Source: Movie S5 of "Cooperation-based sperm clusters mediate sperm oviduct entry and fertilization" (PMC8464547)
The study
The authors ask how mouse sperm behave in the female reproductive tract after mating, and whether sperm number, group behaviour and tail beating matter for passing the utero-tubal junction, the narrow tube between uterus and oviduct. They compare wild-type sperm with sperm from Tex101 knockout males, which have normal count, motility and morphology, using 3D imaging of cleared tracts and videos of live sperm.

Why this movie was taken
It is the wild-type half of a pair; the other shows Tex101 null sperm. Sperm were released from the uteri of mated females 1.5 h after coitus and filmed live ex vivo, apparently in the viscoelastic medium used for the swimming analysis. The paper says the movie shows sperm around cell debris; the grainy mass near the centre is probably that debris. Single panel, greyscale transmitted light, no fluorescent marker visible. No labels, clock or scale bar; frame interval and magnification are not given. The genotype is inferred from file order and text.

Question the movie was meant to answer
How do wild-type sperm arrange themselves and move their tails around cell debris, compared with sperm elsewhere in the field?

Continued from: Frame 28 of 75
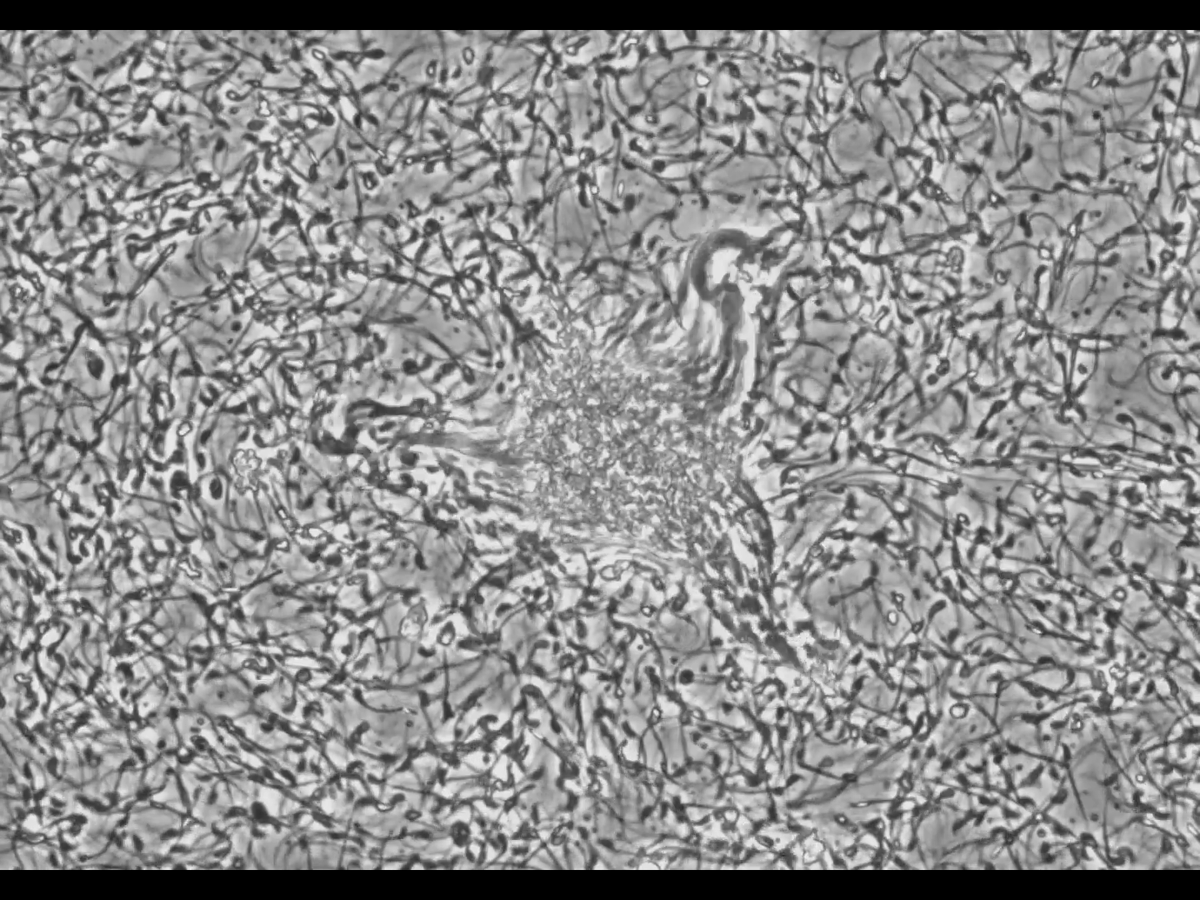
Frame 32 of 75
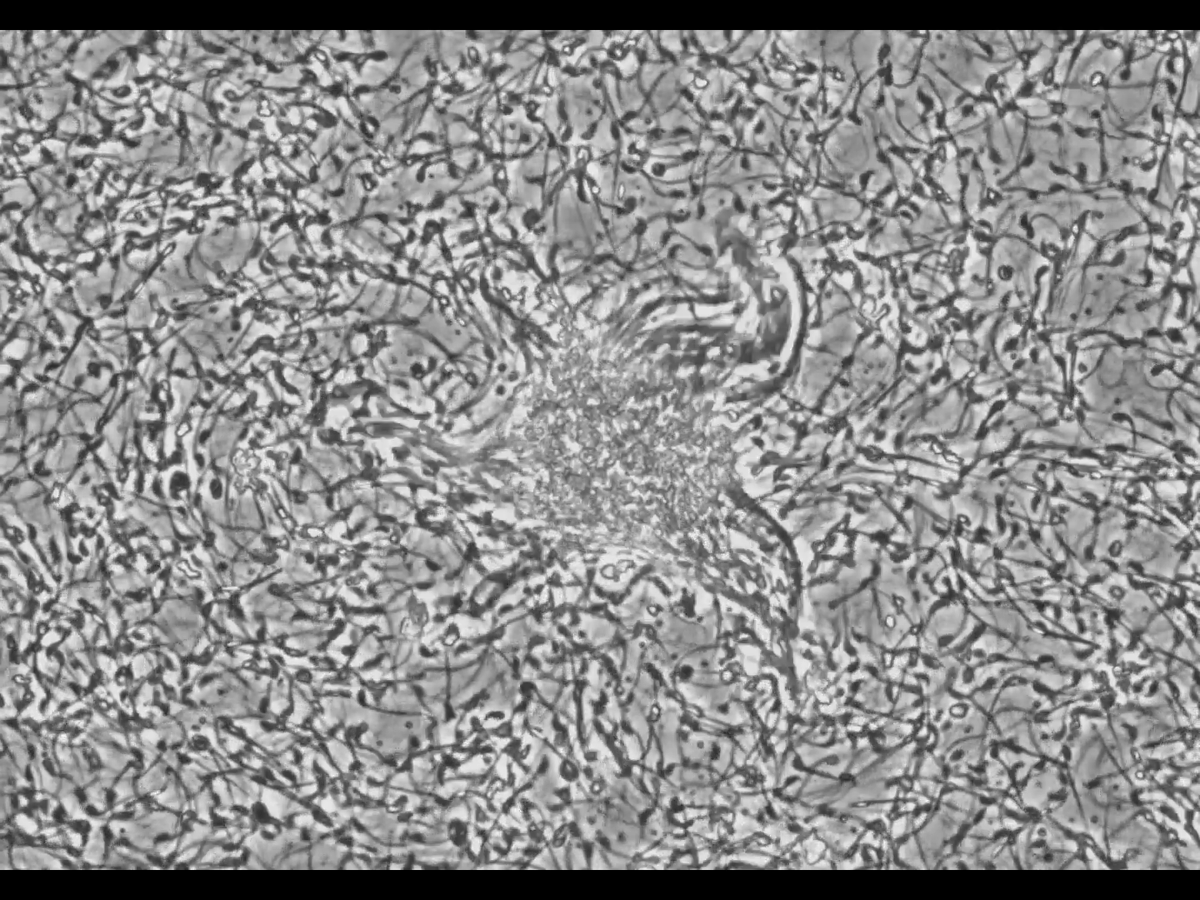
The upper-right sperm bundle repeats the opposite half of its beat. Its outer hook shrinks toward the free ends and is nearly gone by frame 32, while flagella that stood upright swing down along the debris's upper edge and turn sharply outward into a dense crescent. This matches frame 17, again about 15 frames earlier. Three successive phases have now recurred in order, good evidence for a sustained cycle, probably powered by dynein in the sperm's axonemes. The tails fan apart near the mass yet crowd together at the turn, so they can slide past one another while sharing a bend.

In the left bundle, the upper strand arches, curls at its inner end and fades, leaving looser fibres reaching the mass. It may have been the bundle's own outer part folded back, rather than the separate strand I described at frame 28.

The lower-right flagella bow outward along one packed edge, still on their own timing. The debris stays fixed, and sperm elsewhere form no comparable bundles.

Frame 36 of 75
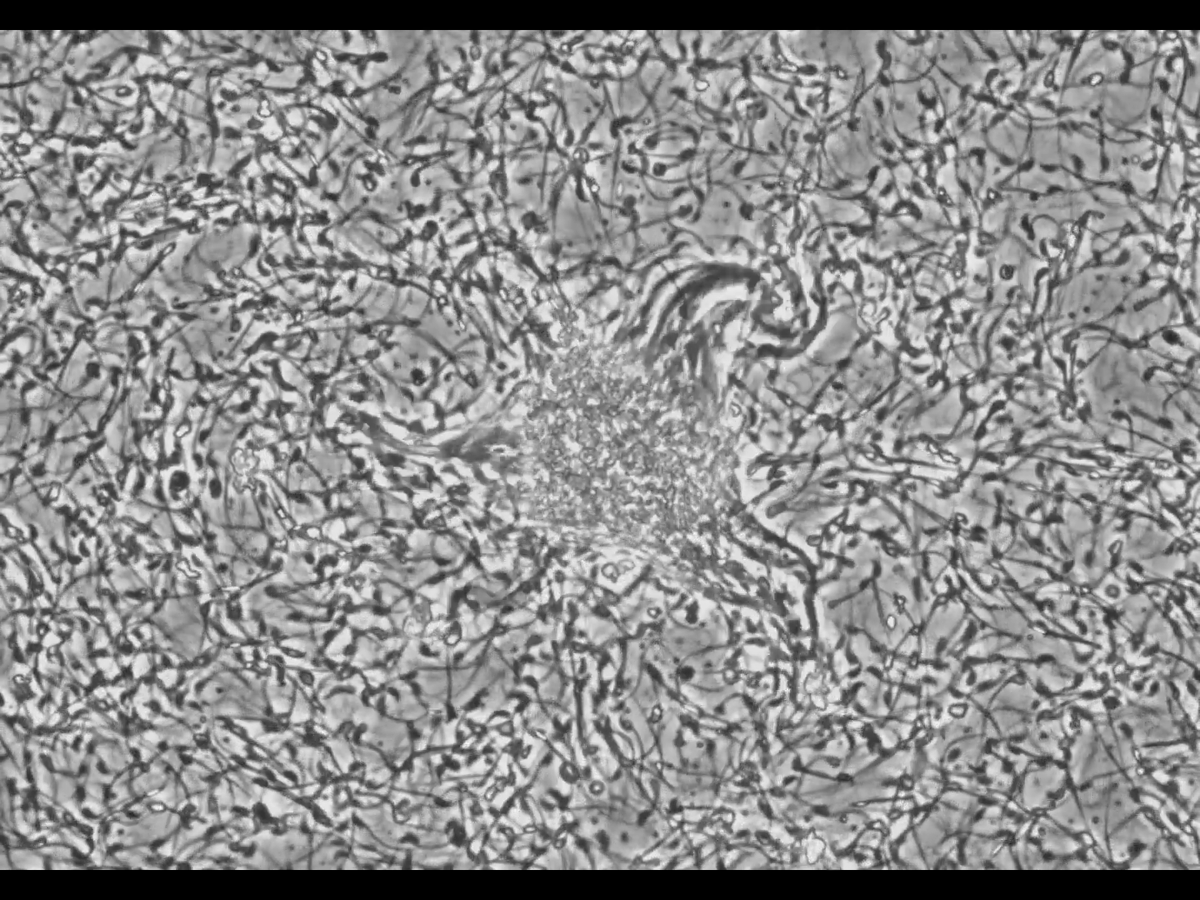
The upper-right sperm bundle starts its return swing again. Flagella lying along the debris's upper edge lift together into a steep, dense arch, while the older crescent moves outward and shrinks into a curl. This repeats the phase near frames 23 to 24, about 13 frames on, so a fourth phase has recurred in order, slightly sooner than the earlier ones. The crescent's lower end pulls away from the mass and lines up with the outer end of the arch, supporting two opposite bends of one travelling wave. Beneath the arch, gaps open between strands reaching different points along the edge; tails with staggered attachments probably curve by different amounts while still swinging together.

The left flagella gather from loose fibres into a dense strand at the mass and sag into a shallow trough with an upturned outer end. In the lower-right bundle, the outward bow shifts away from the debris and sharpens, leaving an S shape, so this group too carries a travelling bend. Debris and surrounding sperm change little.

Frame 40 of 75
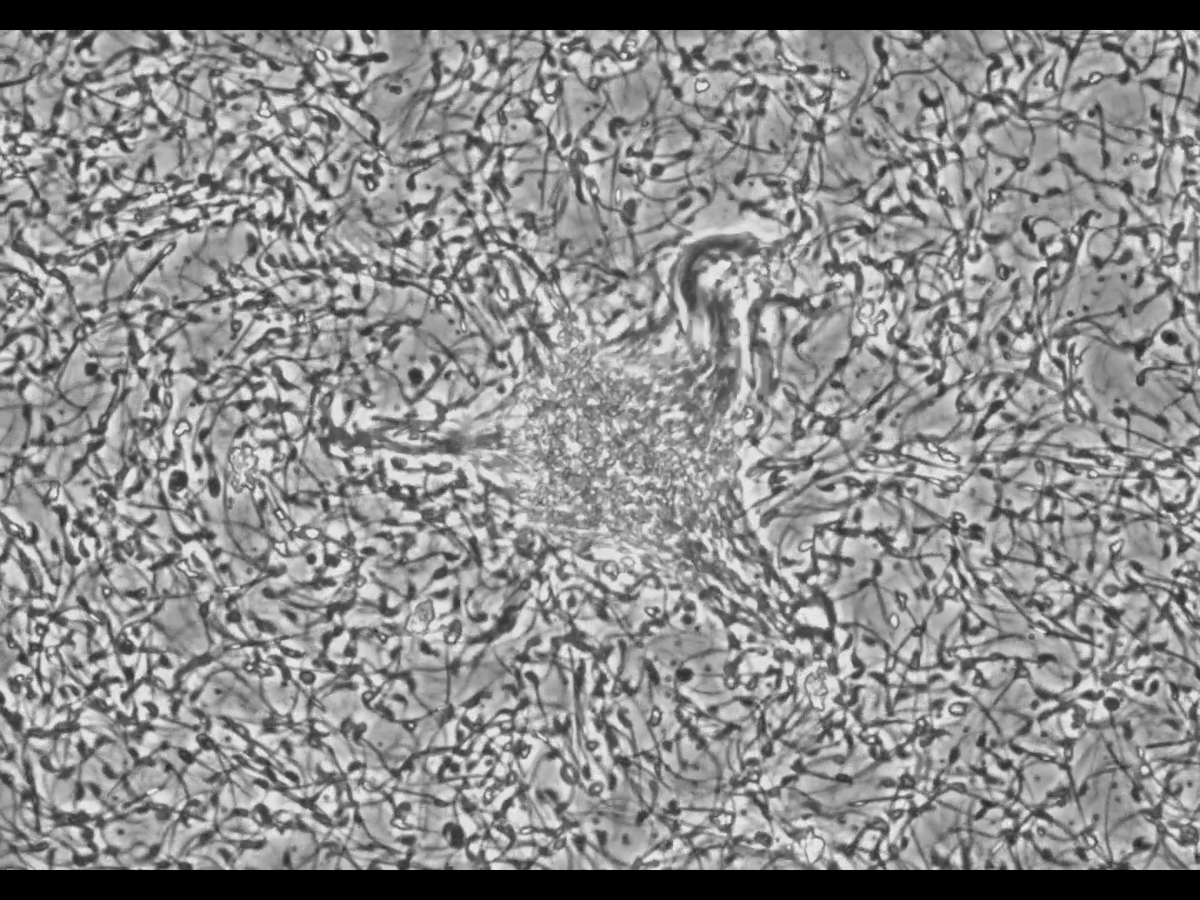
The upper-right sperm bundle completes its return swing, its wave travelling outward as the flagella rise. The broad arch of frame 36 narrows and steepens until tails stand almost upright from the debris's corner and bend sharply over at the top, a fifth phase recurring, about 13 frames after its closest match at frame 27. The main tails crowd together at the bend, while a thin strand farther back along the mass's edge lags behind, probably because it is attached elsewhere.

Across a narrow gap, the old crescent's inner end becomes a second upright strand that bends outward alongside the bundle. This reopens my frame 21 idea that some tails are rooted on the mass's right side, so the single-wave reading I favoured since is less certain.

The left bundle flattens its trough and folds its outer end into a hook. The lower-right flagella pass their bow to a small terminal curl, leaving rippled, looser strands behind. They last did this near frame 21, about 19 frames earlier, so this group probably beats more slowly than the upper-right one. Debris and surrounding sperm change little.

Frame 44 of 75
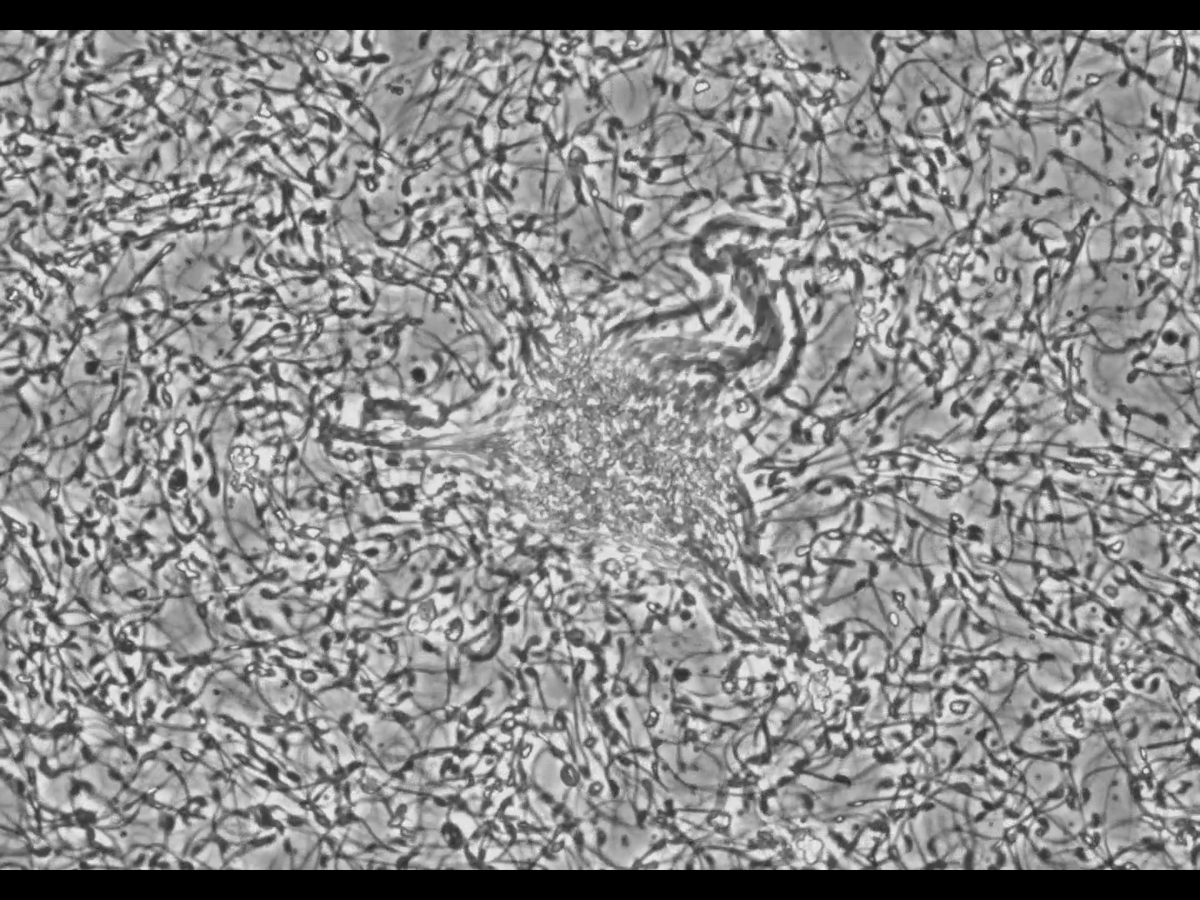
The upper-right sperm bundle sends its main bend outward and starts the opposite one. The upright arch tightens into a hook while the flagella nearer the debris swing down along its upper edge, giving the S shape seen about 13 frames ago, near frame 31. The neighbouring strand bows the same way at the same time, its lower end staying by the mass's corner. That favours separately rooted tails beating in phase with the bundle, probably coupled through the thin fluid gap. The lagging strand farther back also reaches up to join the hook.

In the left bundle, the outer end folds back over a straightened strand, loosely as at frame 28 and with a smaller swing near the mass, supporting the folded-tail reading. The lower-right flagella lose their curl and straighten side by side, a phase last seen near frame 25, about 19 frames earlier. Each group therefore repeats, but at its own rate, with the lower-right one clearly slower than the upper-right. Differences in tail number, attachment or load could set those rates. The debris and surrounding sperm change little.

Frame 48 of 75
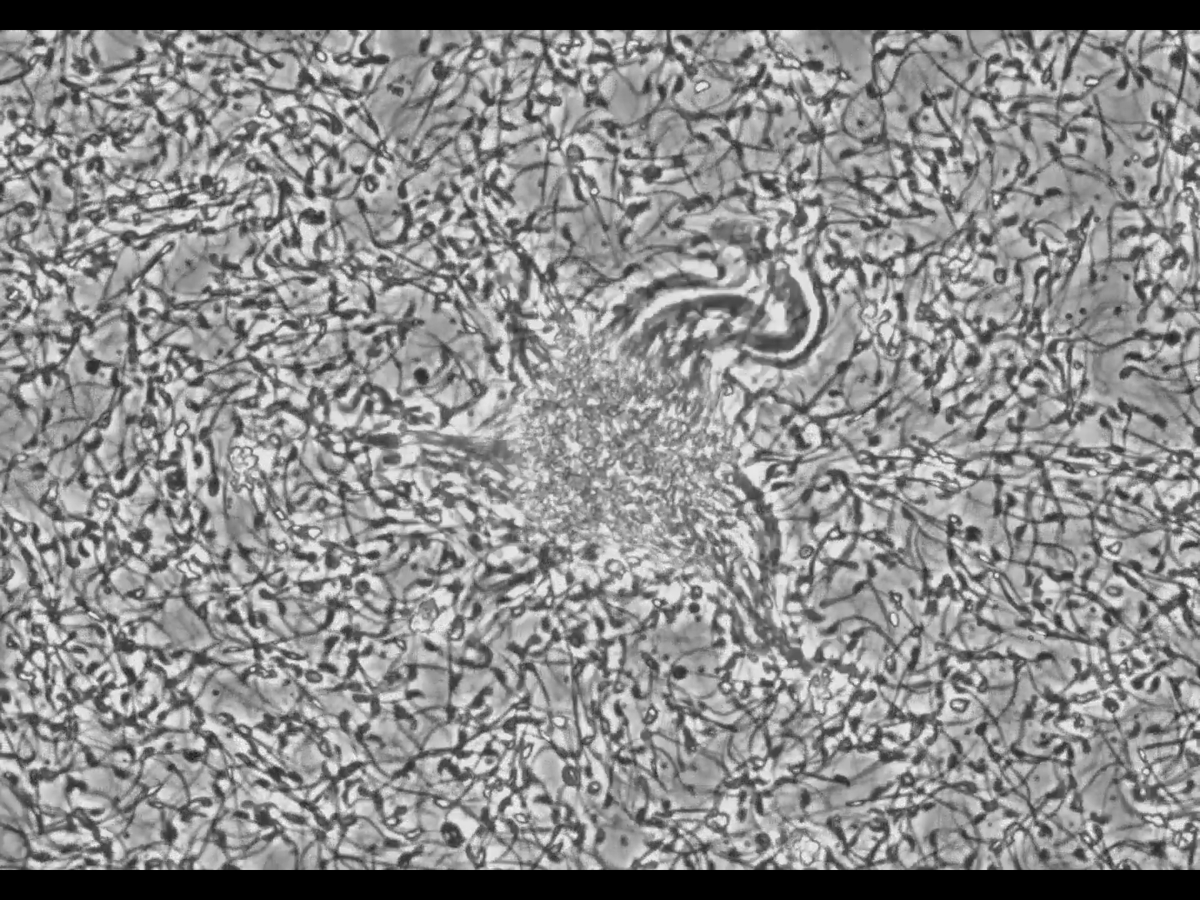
The upper-right sperm bundle completes its opposite stroke and starts back. Its outer hook runs off the free ends, while flagella along the debris's upper edge sweep their sharp turn outward into a dense crescent. By frame 48 the tails nearest the mass are already lifting into nested arches, the start of the return swing, about 14 frames after the same phase near frame 34.

The left bundle loses its folded end and leaves a short strand with looser fibres below it. The lower-right flagella pack into an outward bow along the debris's right edge, as near frame 29, about 19 frames earlier. The two right-hand groups thus keep different rates and drift through each other's phases, so any coupling between them through fluid or debris is too weak to lock them. In paired Volvox cells, flagella of unequal natural rates likewise drift apart when far apart but lock when close [PMC4113993].

The neighbouring strand becomes the crescent's outer layer, and its lower end moves off the mass's corner, which weakens the separate rooting I favoured at frame 44. Debris and surrounding sperm change little.

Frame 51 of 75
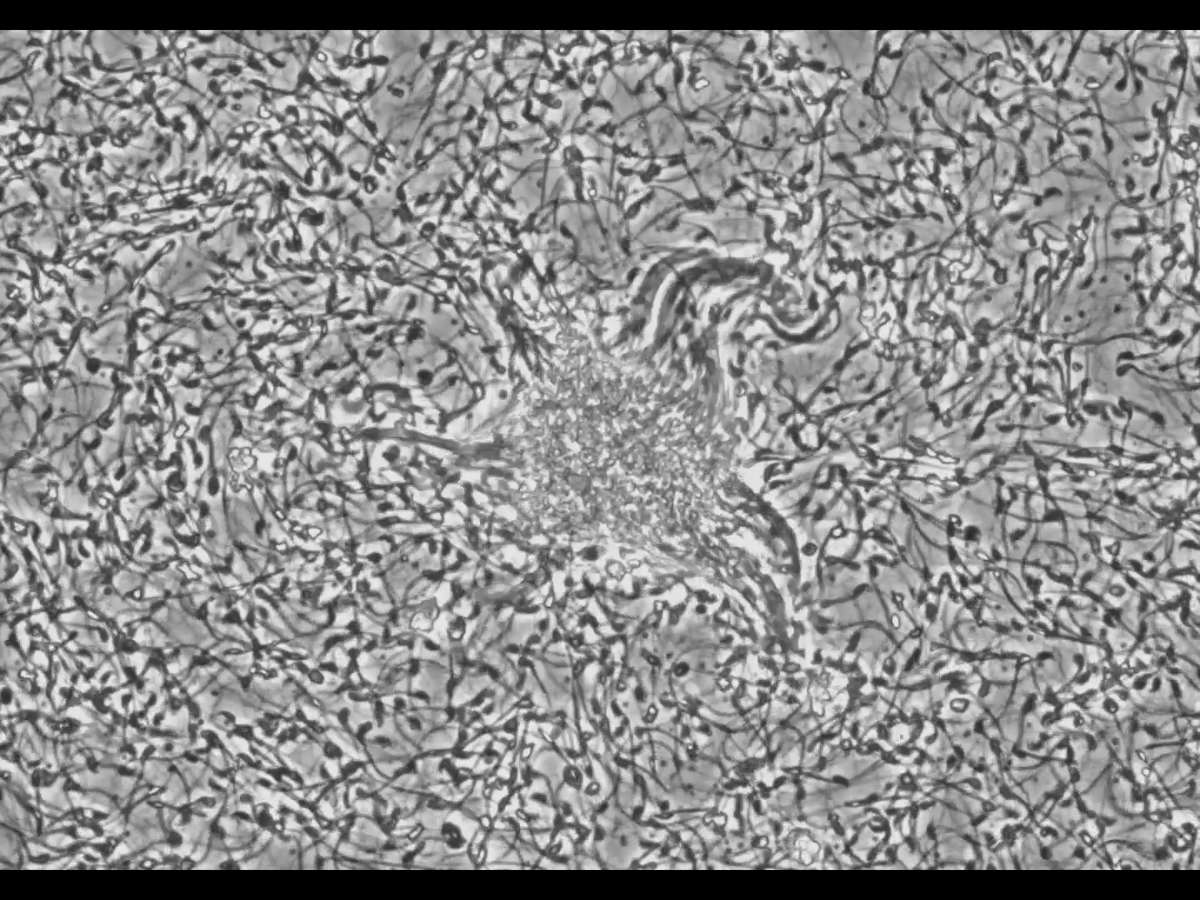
The upper-right sperm bundle swings back across its stroke, as it did near frame 36. Its flagella lift from the debris's upper edge in nested arches that steepen and pull apart at their bases, while the old crescent moves outward and shrinks to a curl. Beneath the arches, tails on the mass's right corner rise nearly upright, and for a time the crescent's inner end curves toward them. Some tails may therefore be rooted there after all, so frame 48 weakened that idea less than I suggested. A spread of attachment points would explain both the fan at the base and the shared bend farther out.

The left flagella gather into one narrow, nearly straight strand, while the lower-right bow moves off the debris and opens a gap from the strands behind it. Shorter flagella at the upper-left corner also draw together and curve, perhaps a fourth, smaller group. Bundling thus seems to occur around much of the debris, while sperm farther away remain disordered.

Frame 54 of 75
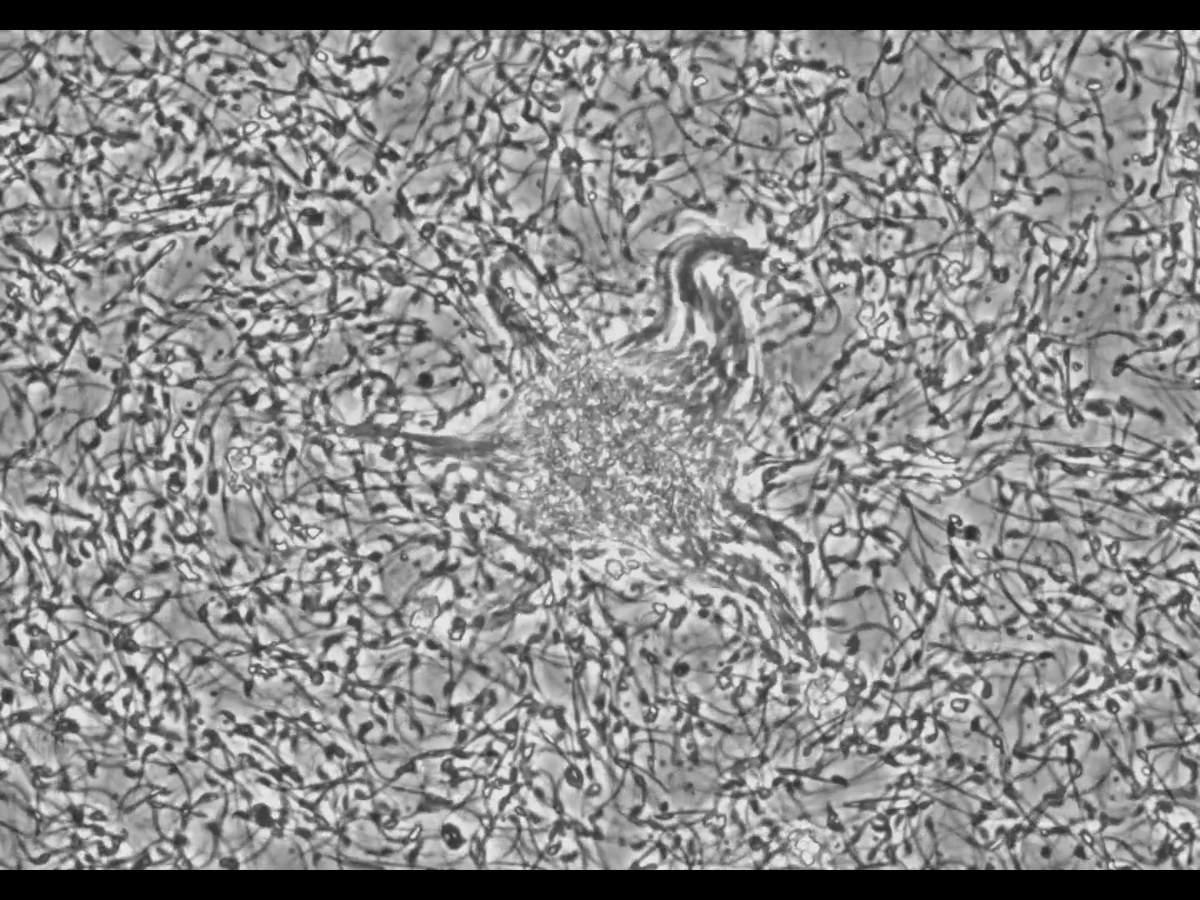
The upper-right sperm bundle nears the end of its return swing, with its bend narrowing into a steep arch while the previous wave's curl shrinks away at the free ends. This recalls frame 40, about 14 frames earlier, so the cycle persists. Flagella from the mass's right corner stay connected there as they rise and lean inward, meeting tails from farther back along the upper edge at the shared bend. That convergence now favours spread-out attachment points over a single folded wave; close contact or fluid coupling probably brings the outer parts into phase despite their different bases.

At the upper-left corner, the shorter flagella pack into a darker strand and hook at their outer end, strengthening the case for a fourth beating group. The left bundle stays nearly straight, while the lower-right bow moves outward, leaving looser, rippled strands. The debris remains a fixed base, and sperm farther away still form no comparable bundles.

